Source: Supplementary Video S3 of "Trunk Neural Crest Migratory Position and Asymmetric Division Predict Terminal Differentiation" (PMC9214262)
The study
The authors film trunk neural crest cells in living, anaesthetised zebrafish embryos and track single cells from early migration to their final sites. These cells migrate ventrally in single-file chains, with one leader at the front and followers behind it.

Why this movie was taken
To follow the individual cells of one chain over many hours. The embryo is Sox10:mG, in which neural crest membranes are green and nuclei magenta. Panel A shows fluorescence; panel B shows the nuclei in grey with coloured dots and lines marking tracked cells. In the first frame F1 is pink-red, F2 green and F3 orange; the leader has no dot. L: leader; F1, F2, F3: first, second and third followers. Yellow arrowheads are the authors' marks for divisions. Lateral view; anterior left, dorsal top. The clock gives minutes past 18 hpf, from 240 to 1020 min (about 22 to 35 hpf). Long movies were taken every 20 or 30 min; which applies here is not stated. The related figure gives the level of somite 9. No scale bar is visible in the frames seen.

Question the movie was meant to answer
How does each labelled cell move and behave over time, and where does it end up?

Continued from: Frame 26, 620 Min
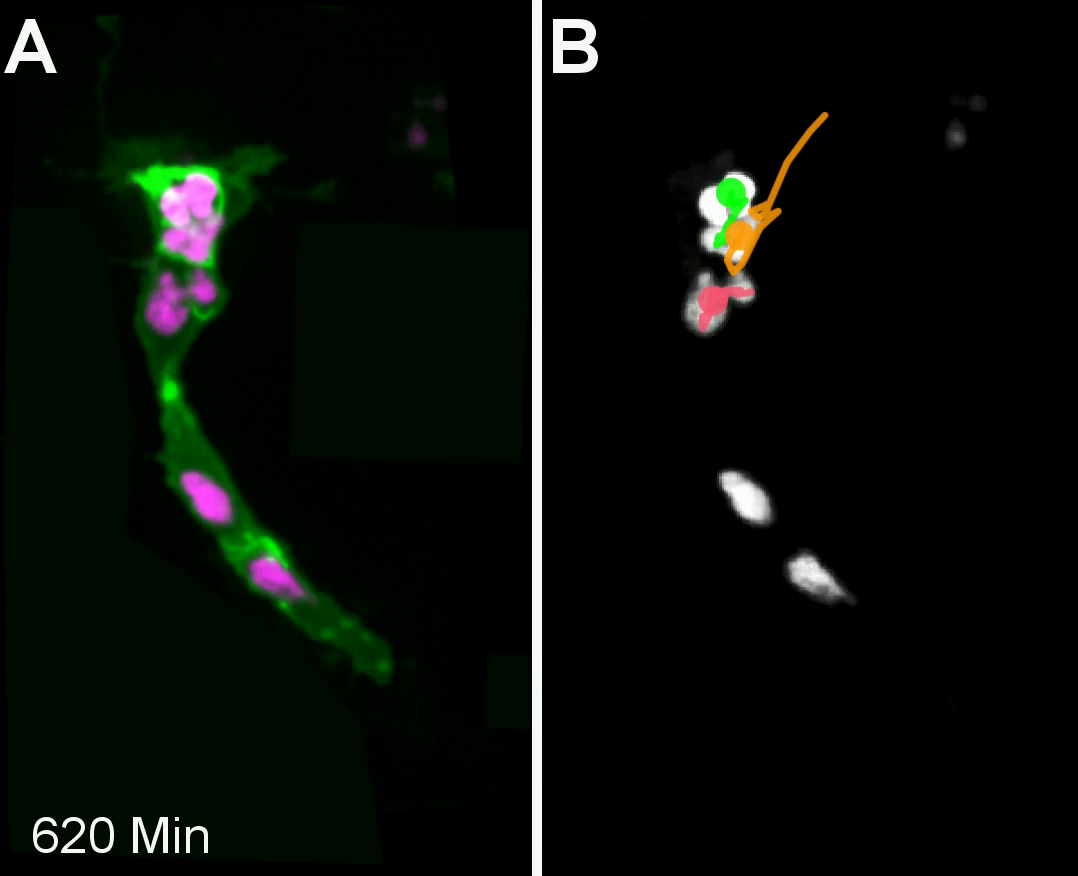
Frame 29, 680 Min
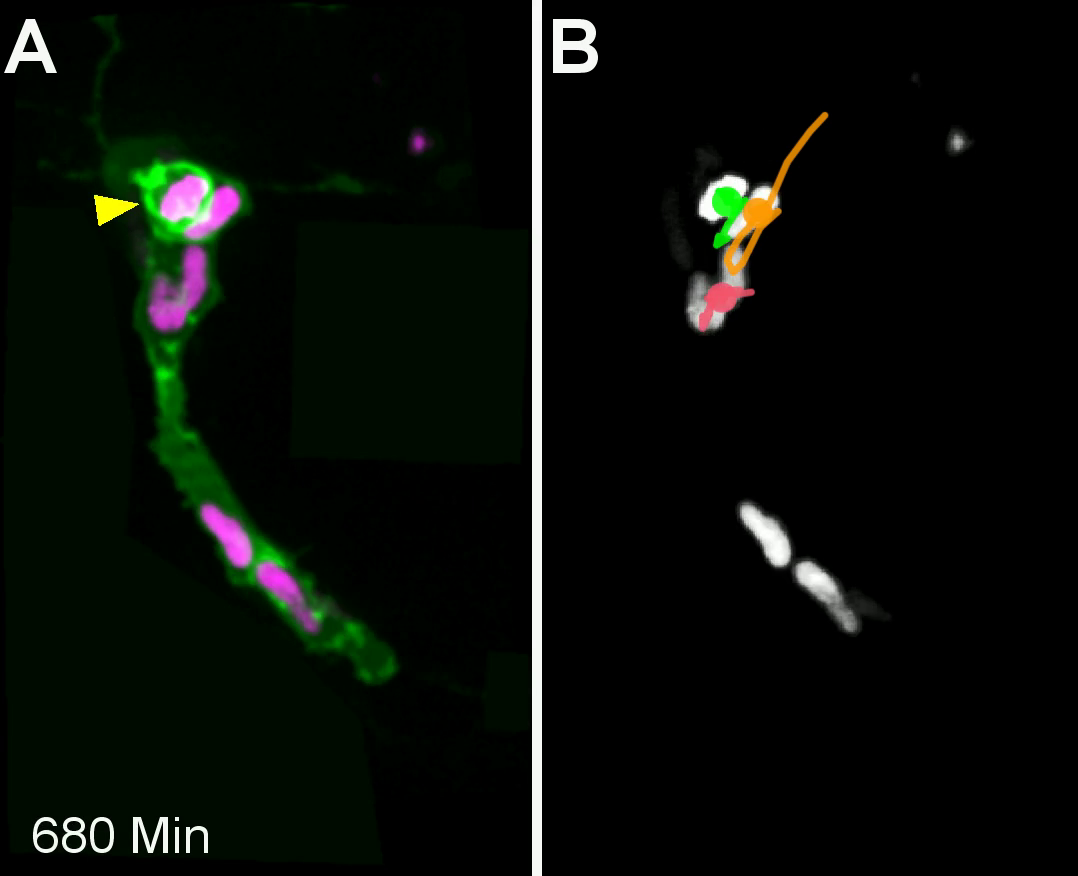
F2 is now very probably in mitosis, still at the dorsal end of the chain. Its lobed nucleus gathers into a compact, very bright mass by 640–660 min, while membrane forms a nearly circular outline around it and the fine protrusions seen at 640 min disappear. By 680 min the chromatin is an oblique block, perhaps a metaphase plate. The authors' arrowhead marks a division here, but no separation is visible yet.

F3 slides back dorsally and posteriorly until its bar-shaped nucleus lies against F2, so its overtaking was temporary. Rounding F2 may be displacing it. F1's body stays put, but its posterior nuclear lobe stretches dorsally into the space F3 leaves, making a U.

The leader's daughters both move their nuclei ventrally, the dorsal one faster, so the gap I read as sisters separating closes again. The ventral tip gains little and becomes bulbous. Behind them, the neck to F1 lengthens but holds, its bright spot spreading along it.

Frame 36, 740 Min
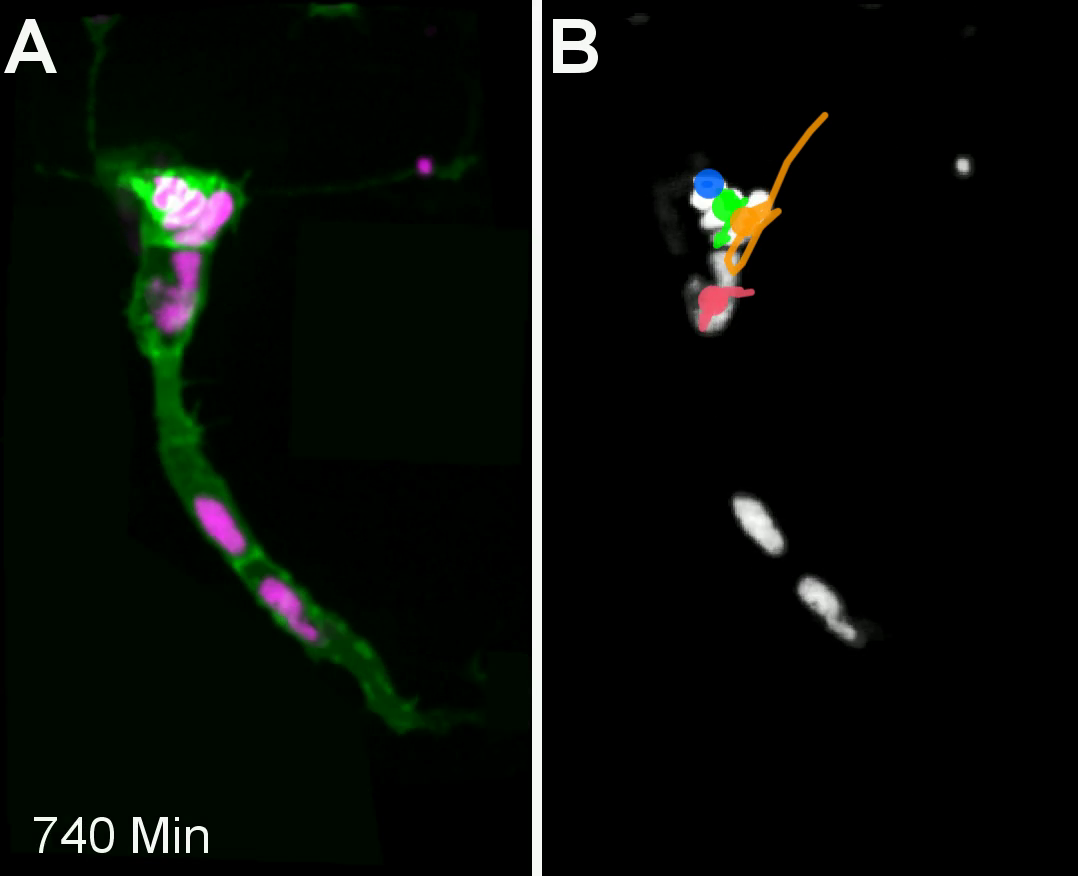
F2 has divided, confirming that the oblique block was a metaphase plate. By 700 min its chromatin has split across that plate into a dorsal-anterior daughter, newly tracked, and a ventral-posterior one pressed against F3. Unlike the leader's daughters, these stay crowded: their nuclei broaden and become lobed as they probably decondense, but hardly migrate. F3 remains alongside them. This compact cluster could be settling, perhaps toward a sensory ganglion, but no fate is shown.

The leader's ventral daughter stalls, then its process lengthens and narrows sharply between 720 and 740 min, while its nucleus follows by a shorter distance. From 700 min a separate thin labelled process lies ahead, posteriorly, and the tip reaches it by 740 min. It may belong to a neighbouring crest cell; contact or overlap in depth cannot be distinguished.

The dorsal daughter's nucleus slips back slightly, reopening the gap between sisters. The neck to F1 stays about as thin as at 680 min, but its bright membrane shifts toward F1 and filopodia sprout along it, so the link persists without visibly strengthening or failing. F1 holds position as its anterior lobe dims, perhaps as its nucleus shifts into the posterior arm.

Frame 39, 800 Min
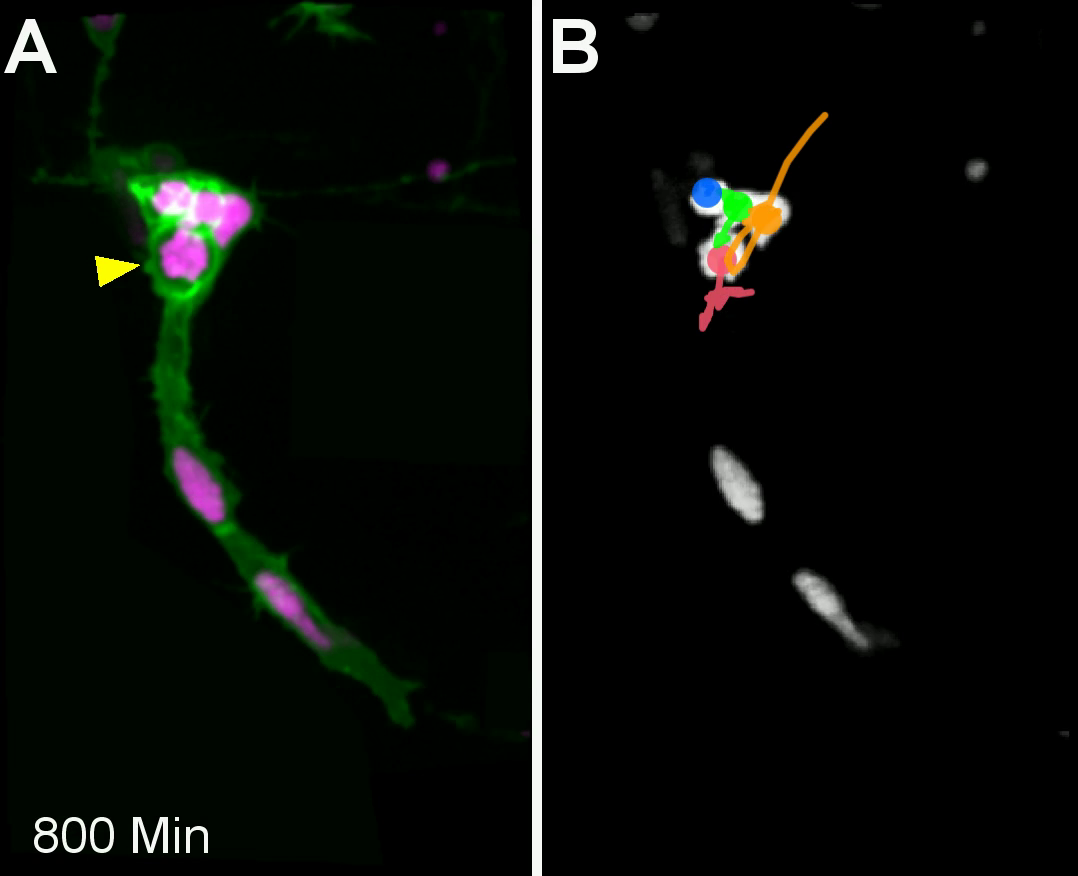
F1 is now very probably in mitosis, and it gets there by drawing its cell body back dorsally. Its U-shaped nucleus shifts dorsally by 760 min, then by 780 min becomes a round body with a dark centre against the F2-F3 cluster. This supports the nucleus moving into the dorsally directed arm. By 800 min the chromatin is brighter and knobbly, as in prometaphase, inside a rounded membrane outline. The authors' arrowhead marks a division, though no separation is visible. Divisions so far have not followed chain order: leader, F2, then F1.

The dorsal leader daughter's nucleus also slips back, mostly by 760 min, then stops. Its process probably fills the stretch F1 vacates, keeping the chain joined by a long, filopodia-rich stalk. Its sister's nucleus stays put and the tip broadens and forks without net gain. The neighbouring process is separate again, so any contact was brief.

F2's daughters and F3 remain clustered, F3 edging posteriorly, consistent with settling.

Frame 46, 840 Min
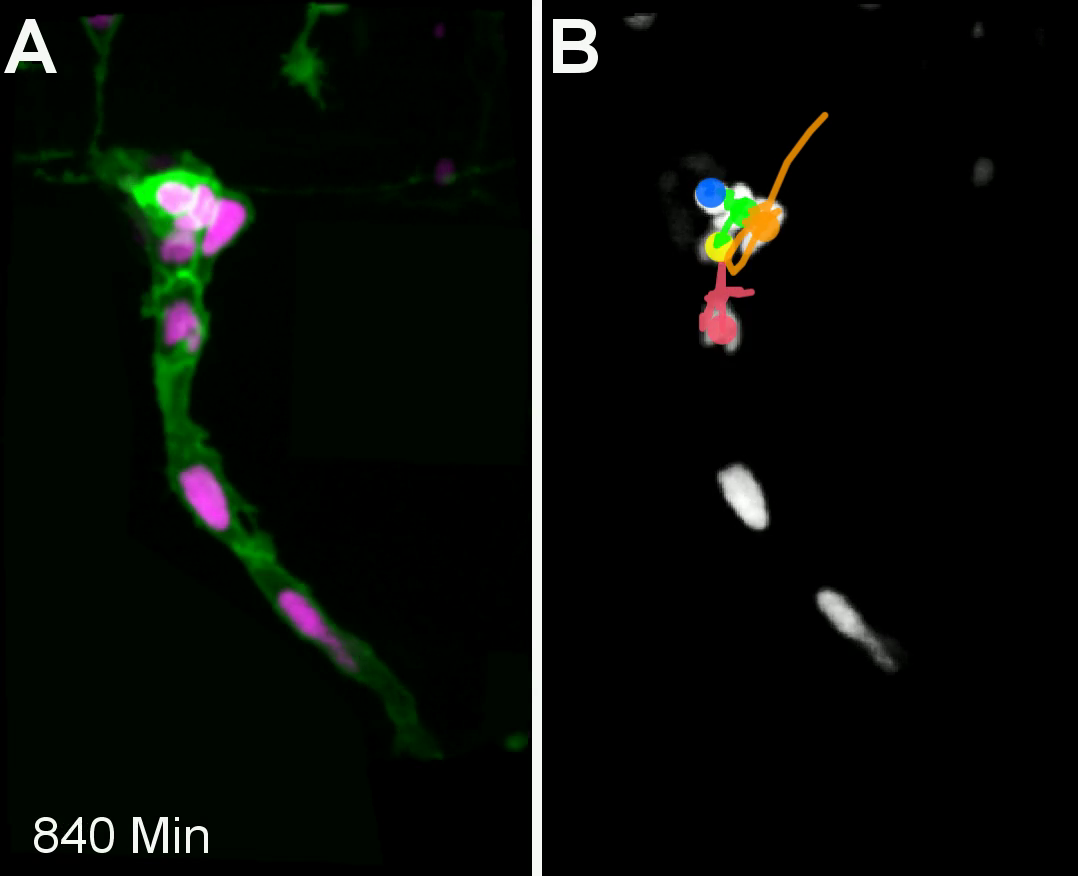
F1 has divided, confirming the mitosis suspected at 800 min and sending its daughters in different directions. By 820 min the chromatin has separated along the dorsoventral path, with membrane arcs between the two masses. As with the leader, the corridor or neighbour contacts may have oriented the spindle. The dorsal daughter, newly tracked, stays against the F2-F3 cluster, its nucleus dimming as it probably decondenses. The ventral daughter's notched nucleus keeps moving ventrally to 840 min, back to about the lowest level its mother had reached. F1's retreat was therefore temporary, probably linked to rounding, and one daughter now rejoins the chain while the other stays with the cluster.

The leader's ventral daughter resumes migration: its tip loses the fork and extends mostly by 820 min, then broadens, while its nucleus follows. Its sister's nucleus shifts slightly ventrally and becomes shorter and brighter, from reshaping or perhaps early condensation. The link between them thins, then refills.

F2's daughters and F3 hold position, still consistent with settling. A separate branched process descends from dorsally, possibly from another crest cell.

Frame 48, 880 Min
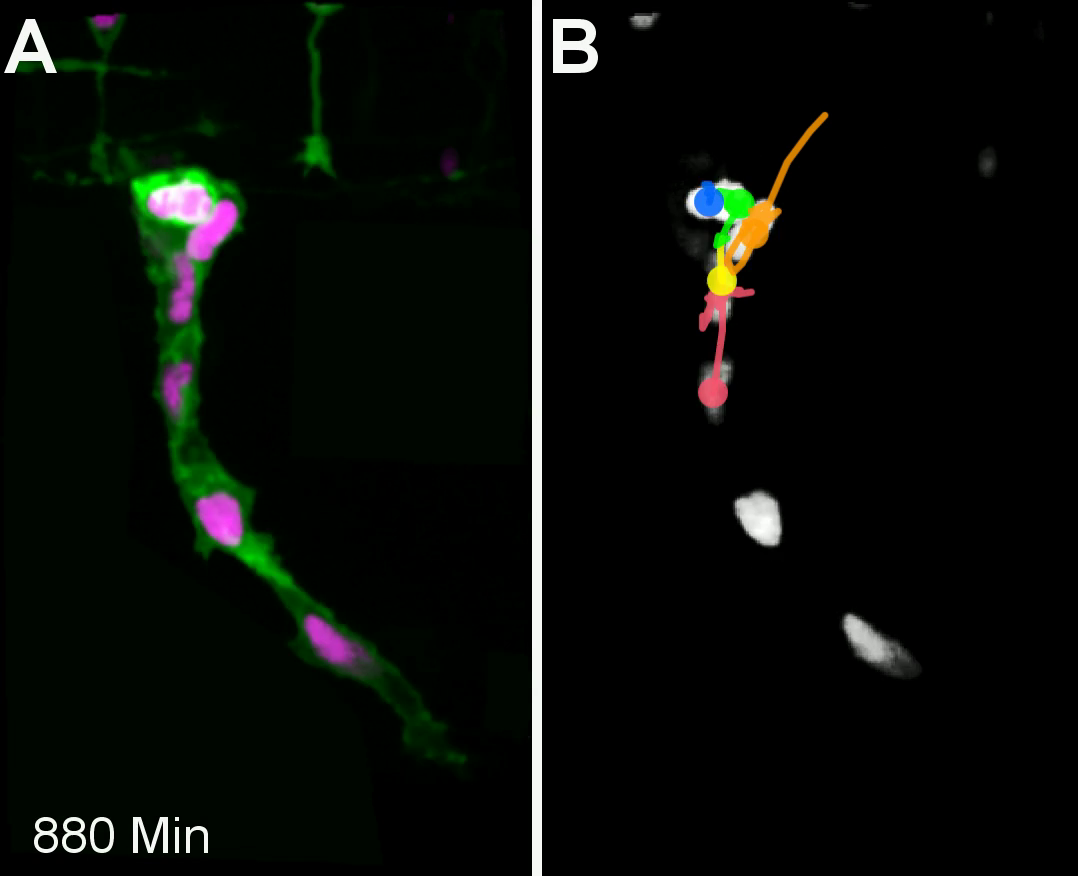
Both F1 daughters are now migrating ventrally, so I was wrong that the dorsal one stays with the cluster. The ventral daughter barely moves until 860 min, then jumps ventrally by 880, passing the lowest point F1 reached. Its sister stretches from 860 min into a thin, beaded nucleus and follows into the stalk, consistent with squeezing into space just vacated. F2's daughters instead line up side by side at the dorsal end. F3's nucleus lengthens but stays beside them, so the settling group now looks like F2's progeny and F3.

The leader's dorsal daughter edges ventrally while its nucleus shortens and widens and brief filopodia-like spikes reach out on both sides. Rounding toward mitosis is possible, but its chromatin is not clearly condensed. Its sister's nucleus advances steadily; the tip forks at 860 min, then narrows to one posterior-ventral branch, perhaps sampling direction again.

The separate dorsal process keeps descending on a thin shaft with a splayed, growth-cone-like end, so it could be an axon rather than migrating crest.

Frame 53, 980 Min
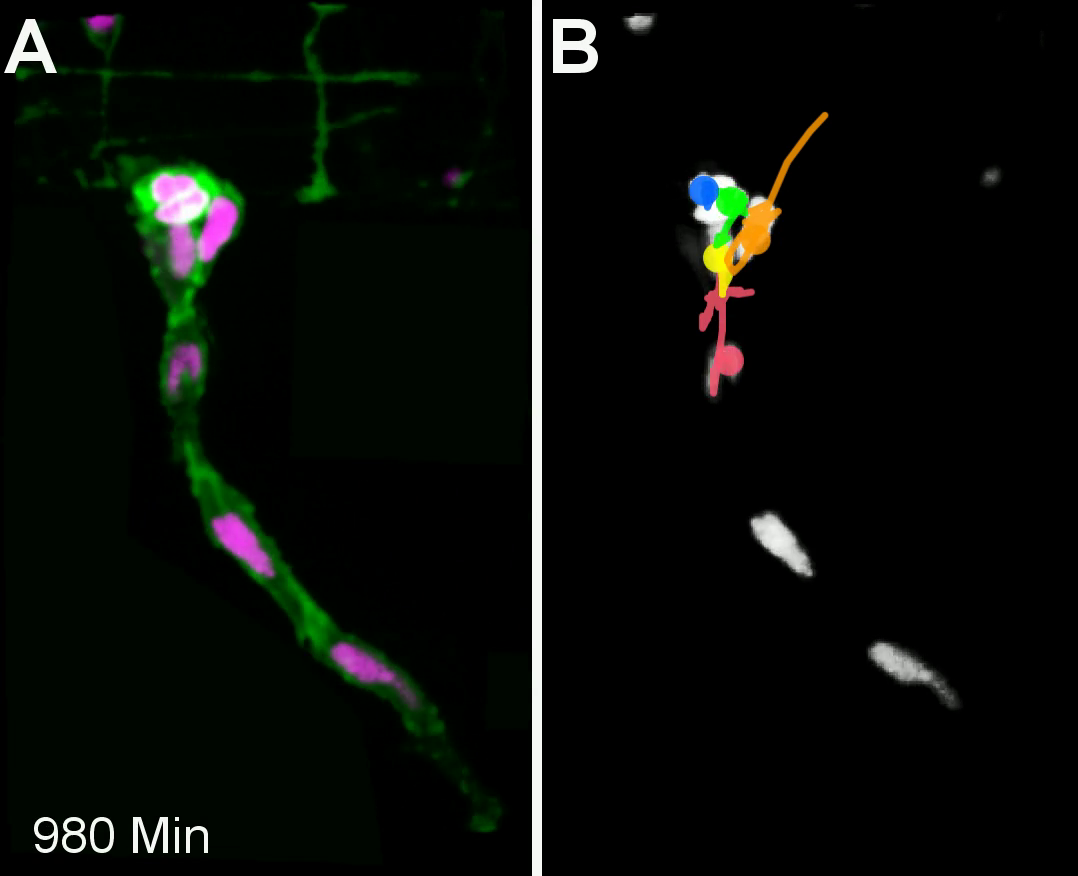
The chain is splitting into an advancing front and a retreating rear. The leader's ventral daughter lengthens its process steadily, but its nucleus largely waits until 960 min, then jumps forward behind a thin, dim nuclear taper, again with protrusion ahead of nuclear squeezing. Its sister's nucleus becomes wedge-shaped, then elongates and follows slowly, so the rounding at 880 min was not mitotic.

F1's ventral daughter slips back dorsally, mostly by 920–940 min, and its nucleus folds into a horseshoe. The dorsal daughter edges ventrally at first, then withdraws and broadens beside F2's daughters and F3, so its migration at 880 min was only an excursion. A bright membrane band marks the narrowing F1 sister contact, while a thin, continuous stalk still reaches the leader's progeny. The compact dorsal cluster probably prefigures a sensory ganglion, though no fate marker shows this.

Dorsally, a long, straight anterior–posterior process grows past the descending one, whose advance slows. Both look more like neurites than migrating crest.

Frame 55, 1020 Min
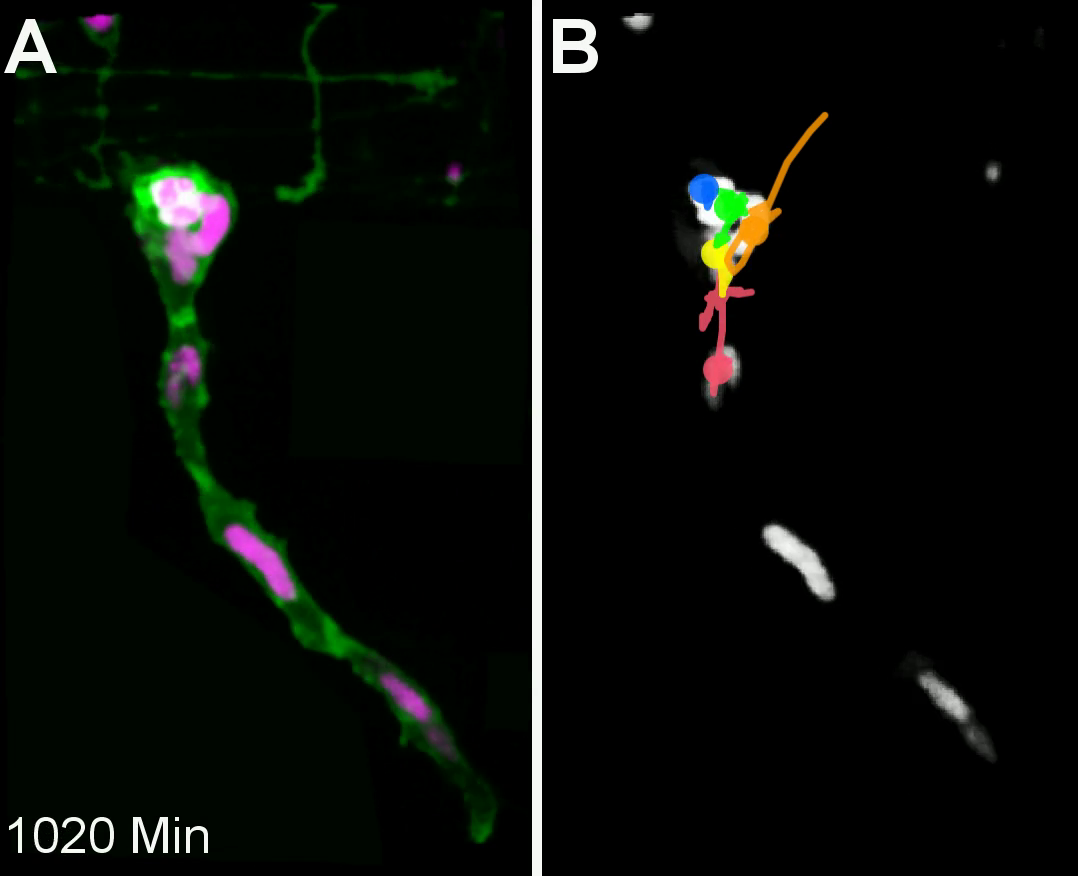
The leader's two daughters keep migrating while the rear settles. The ventral daughter draws its nucleus forward in both 20-minute steps, slimming it as it follows the dim leading taper, but its tip gains little, so the cell body is again catching up with its process. A faint nuclear signal trails behind at 1020 min, perhaps a stretched rear lobe or a cell at another depth. Its sister's wedge becomes a smooth, bent rod moving along the same path, probably moulded by it.

F1's ventral daughter holds position; its track shift is mostly nuclear reshaping. Its dorsal sister and F2's daughters stay clustered, with F3 pressing closer. The membrane band at the F1 sister contact becomes compact but holds, and the stalk remains continuous.

Place in the chain thus broadly relates to outcome: leader progeny lie ventral, F2's and F3 dorsal, F1's between. No F3 division was seen, and fates remain unproven.

Dorsally, the straight process extends its splayed tip and the descending one turns anteriorly, as growing axons would.

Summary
Trunk neural crest cells migrate ventrally as a connected chain, extending processes into a narrow path and then drawing deformable nuclei after them. At 240 min the leader already has a long ventral process, while followers crowd dorsally. By 420 min its nucleus has moved well ahead of the stalled followers, with labelled membrane spanning the gap. The leader's nucleus stops by 440, rounds up at 500 min and has divided by 520; its ventral daughter takes the front. F3 passes F2 at about 500 min but has returned dorsally by 680. F2 divides by 700 min within the dorsal cluster. F1 draws its nucleus back dorsally, then divides by 820. At 880 min both F1 daughters are moving ventrally, but both later slip back, the dorsal one into the cluster. From about 960 min the leader's daughters move their nuclei markedly ventrally while the rear stays compact. Membrane appears continuous to the end, although this label cannot show which adhesions hold the cells together.

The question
The movie answers this partly: movements and divisions are clear, fates are not. The leader makes the greatest sustained ventral advance, and both daughters lie ventral at 1020 min, still migrating. F1 shuttles and divides (800–820 min); one daughter ends in the stalk, the other at the ventral edge of the dorsal cluster. F2 stays dorsal, divides (680–700 min), and both daughters remain there. F3 descends by 320 min, briefly overtakes F2, then settles beside F2's daughters without a visible division. Chain position therefore broadly relates to outcome in this one chain. Overlap at 480–500 min leaves some identity risk, and no marker shows a sensory or sympathetic fate.

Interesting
The leader and F1 separate their chromatin along the migration path (520 and 820 min), whereas F2 divides obliquely in the crowded cluster. In other zebrafish trunk chains, leader cytokinesis is usually perpendicular to migration and the front daughter becomes the new leader (16 of 19 cases each), while followers show no such bias (PMC4893160). The leader here fits that pattern; F1's alignment may be chance or come from the narrow stalk. Confinement or neighbour contacts may orient spindles, but three divisions cannot show cause; spindle imaging after ablating a neighbour or widening the path would test it.

The leader's progeny repeatedly extend first and move their nuclei later, with rods and thin tapers (720–740, 880–1020 min). Nuclear passage may limit speed. The deformation is clear but the limit is a guess; altering lamin levels or locally inhibiting myosin, with nuclear speed measured, could test it.

F1 retreats before mitosis, and its daughters end apart, one in the stalk and one in the cluster. Trunk crest cells are known to stall before dividing and regain speed afterwards (PMC4893160), but going backwards is more than a stall. Unequal inheritance of contacts or signalling might explain the daughters' split, though simple crowding might too. My confidence is low; Notch and adhesion reporters, with many F1 divisions tracked, could distinguish these.

